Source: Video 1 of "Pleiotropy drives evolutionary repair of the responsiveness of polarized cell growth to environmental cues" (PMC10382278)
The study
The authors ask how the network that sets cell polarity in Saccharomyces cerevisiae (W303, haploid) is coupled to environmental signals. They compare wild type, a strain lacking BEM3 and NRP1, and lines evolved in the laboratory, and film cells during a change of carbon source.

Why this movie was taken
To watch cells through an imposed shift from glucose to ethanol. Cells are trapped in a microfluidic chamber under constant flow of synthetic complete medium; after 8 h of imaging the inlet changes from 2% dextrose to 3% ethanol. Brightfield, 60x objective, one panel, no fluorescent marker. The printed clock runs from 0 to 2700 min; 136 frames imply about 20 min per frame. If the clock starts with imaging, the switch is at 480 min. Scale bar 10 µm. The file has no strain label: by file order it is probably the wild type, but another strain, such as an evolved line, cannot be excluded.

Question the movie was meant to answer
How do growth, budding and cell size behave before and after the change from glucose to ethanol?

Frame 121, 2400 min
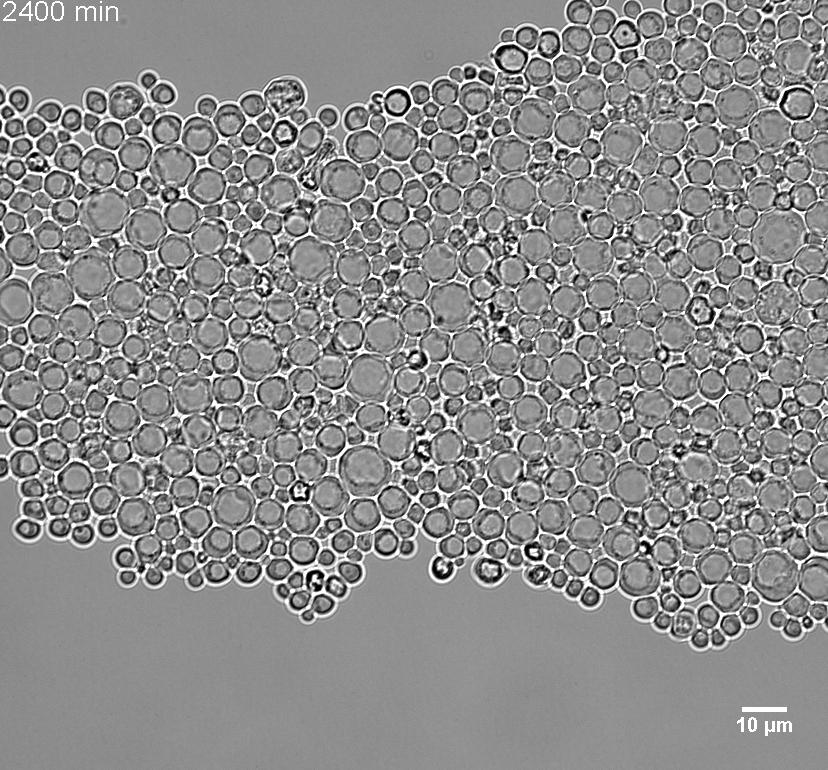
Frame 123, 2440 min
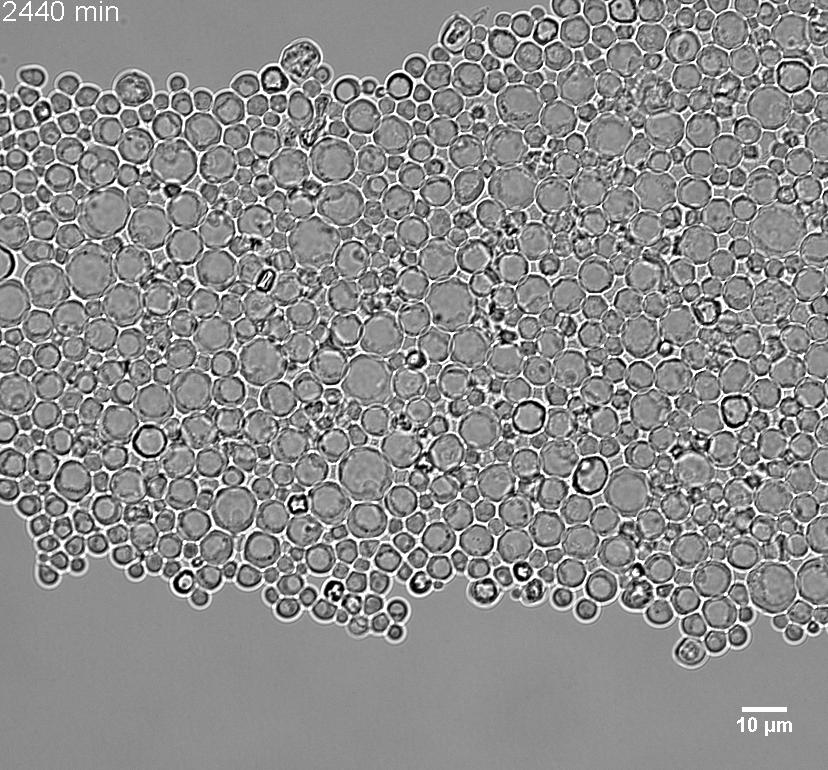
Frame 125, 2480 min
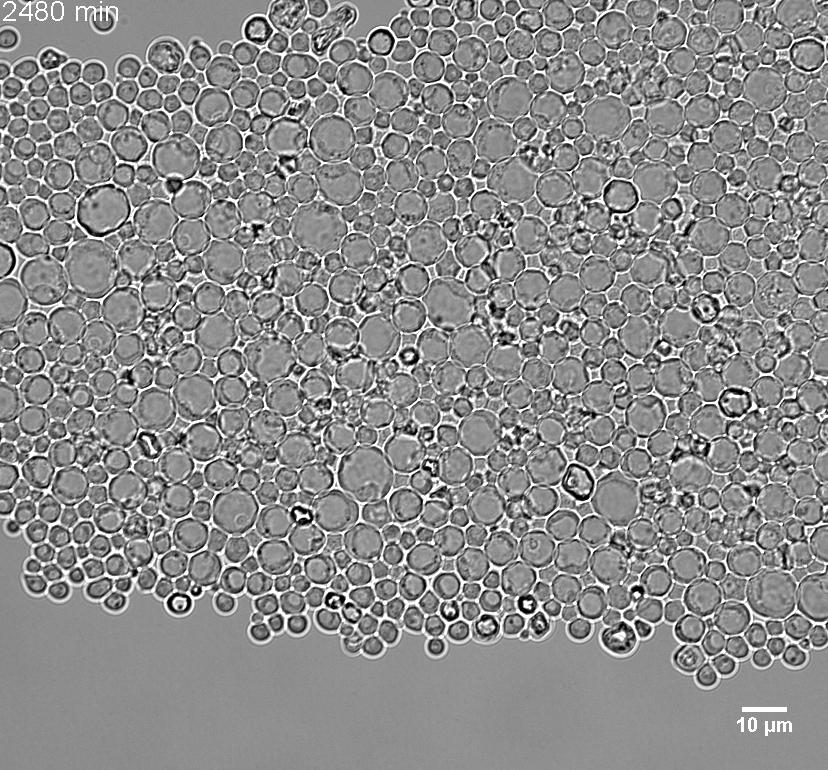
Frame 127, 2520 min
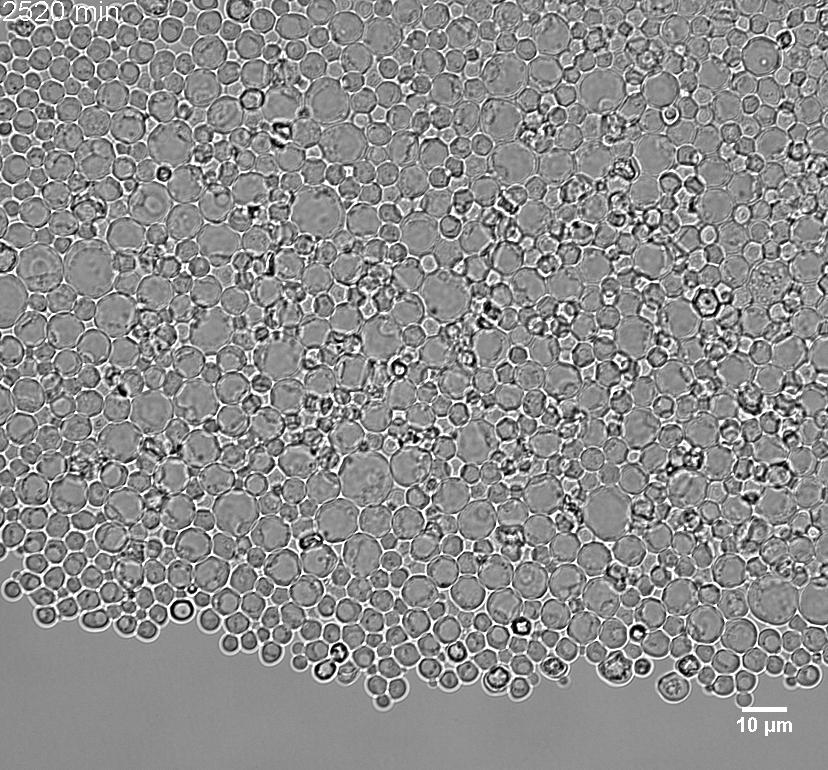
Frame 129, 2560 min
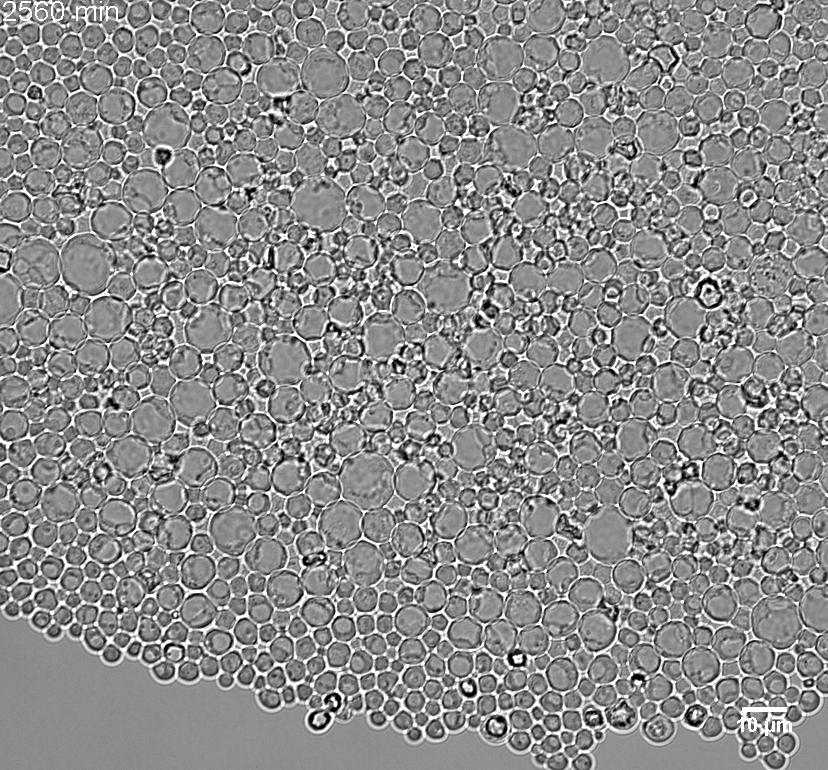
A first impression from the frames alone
The whole sheet speeds up abruptly at clock 2400 min, exactly 40 h, as vacuoles change appearance. Seen: after hours of spreading at about 0.3-0.6% area per 20 min, the sheet steps to 1.5-1.8% within one or two frames and later peaks near 5-6%. Smooth round vacuoles in many large cells become uneven over the same frames. A gradual adaptation finished separately by each cell should not be this synchronous. Arithmetic: 2400 min is 40 h, as round a number as the 8 h switch, which makes a scheduled medium step plausible. The background documents none. Inference: returned sugar, altered flow or a refreshed reservoir could each do this. Release of stored pressure alone fits poorly because the faster spread is sustained. If undocumented, the change would alter how all late frames are read as an ethanol phenotype.

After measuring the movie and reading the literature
A yeast sheet speeds up at 40 hours
In one movie a slow-growing yeast sheet on ethanol starts to spread about four times faster at 40 hours and its margin comes to look glucose-grown again; the one other movie of the study also changes at about that time, which suggests, but does not prove, an undocumented change in the medium or flow.

What caused the event below is untested: there is no pump log, dye, reporter or third position.

Yeast moved from glucose to ethanol stop growing, enlarge their vacuoles and later resume slowly. The documented 8 h switch is clear: sheet growth falls from 16% per 20 min to 0.2% within two frames, and round vacuoles appear. It is the positive control for the claim that something as abrupt happens at 40 h.

In the main movie it does. Growth is 0.4-1.1% in 9 of 9 frames up to 2380 min, then 1.2, 2.4, 3.4 and 4.0%. Patch tracking, which does not use the outline, gives 0.7-1.4% in 10 of 10 pairs sampled before and 3.3-4.7% in 14 of 14 pairs after. Of 19 boxes, 10 first accelerate at pairs 120-122, 15 by pair 123, all by 126 and none earlier; most of the sheet changes within a few frames, not all in one. By eye, vacuoles become uneven and the margin fills with small cells like those in glucose. These appearance changes were not counted, and the two pixel measures of them are not specific. Background, halo and position are steady; a probable focus change comes later, at frame 127.

Video 2, a swollen, almost static colony, also changes: about six cells darken or collapse at frames 122-124, and linear expansion rises from 0.11-0.30% in 19 of 19 pairs to 0.42-0.75% in 5 of 5. Against this, it had larger image changes at pairs 56 and 70, its later growth is erratic, and it does not come to look glucose-grown.

Two of two movies changing near one clock time favours a cause outside the cells. I infer a change in the supply, most likely returning glucose (0.60); another external change is 0.25. Intrinsic adaptation fits poorly, since the sheet was slowing beforehand.

The paper documents one switch. Its 4 of 4 late panels are at 39.90 h, at or just before onset, though the movies run to 45 h. This may mean that 40 h was the planned end, and the published ethanol stills are probably little affected.

Vacuole enlargement on glucose loss is known, as is slow growth after the shift. What is left is a warning about these two files: frames 121-136 should not be read as an ethanol phenotype until the medium is known. It is classed as an experimental artefact by inference; the pump protocol or other raw positions would decide.

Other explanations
(1) Another external change (flow or pressure, fresh ethanol reservoir, temperature, oxygen), 0.25. FOR: equally synchronous in 2 of 2 movies; Video 2 shows change without a glucose look. AGAINST: does not itself explain the glucose-like margin. (2) Intrinsic late adaptation to ethanol, 0.08. FOR: onset spreads over several frames in the boxes. AGAINST: the sheet was slowing beforehand; the other colony changes at the same time. (3) Mechanical release of a jammed sheet, 0.04. AGAINST: sustained in 14 of 14 pairs, free margins present before. (4) Imaging artefact, 0.02. AGAINST: steady background, halo and position; new cells. (5) Fast subclone, 0.01. AGAINST: 19 of 19 boxes change by pair 126.

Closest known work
PMC4811765 (opened in passages) is nearest: acute glucose starvation raises vacuole-to-cell volume from 0.25 to 0.40 and shrinks cells by about 15%; re-adding glucose reverses stiffening. Same: vacuoles enlarge on sugar loss. Differs: acute starvation, and the passages read do not follow vacuoles or growth on re-addition after 32 h of ethanol. PMC10793178 (opened in passages): growth falls from 0.37 to 0.08 per h after the diauxic shift; the opposite direction. PMC10382278 (source, opened): the 8 h switch only. PMC6211830 (listing only): transitions in fluctuating sugars. Left as new: only that these two deposited movies contain an unreported change at about 40 h; no new physiology.

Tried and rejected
Visible area alone (biased once the sheet leaves the field). Edge-band expansion after frame 123 (one value -32%). Texture correlation as separate proof of vacuole change (confounded by motion). Margin dark fraction as a glucose marker (also low at frame 80; not reproduced at the documented switch in Video 2). Changed-block jump in Video 2 as a unique event (pair 70 was higher). Literature on end-of-program flow in this plate: search gave nothing useful. Not done: cell segmentation, single-cell vacuole counts, blind scoring.

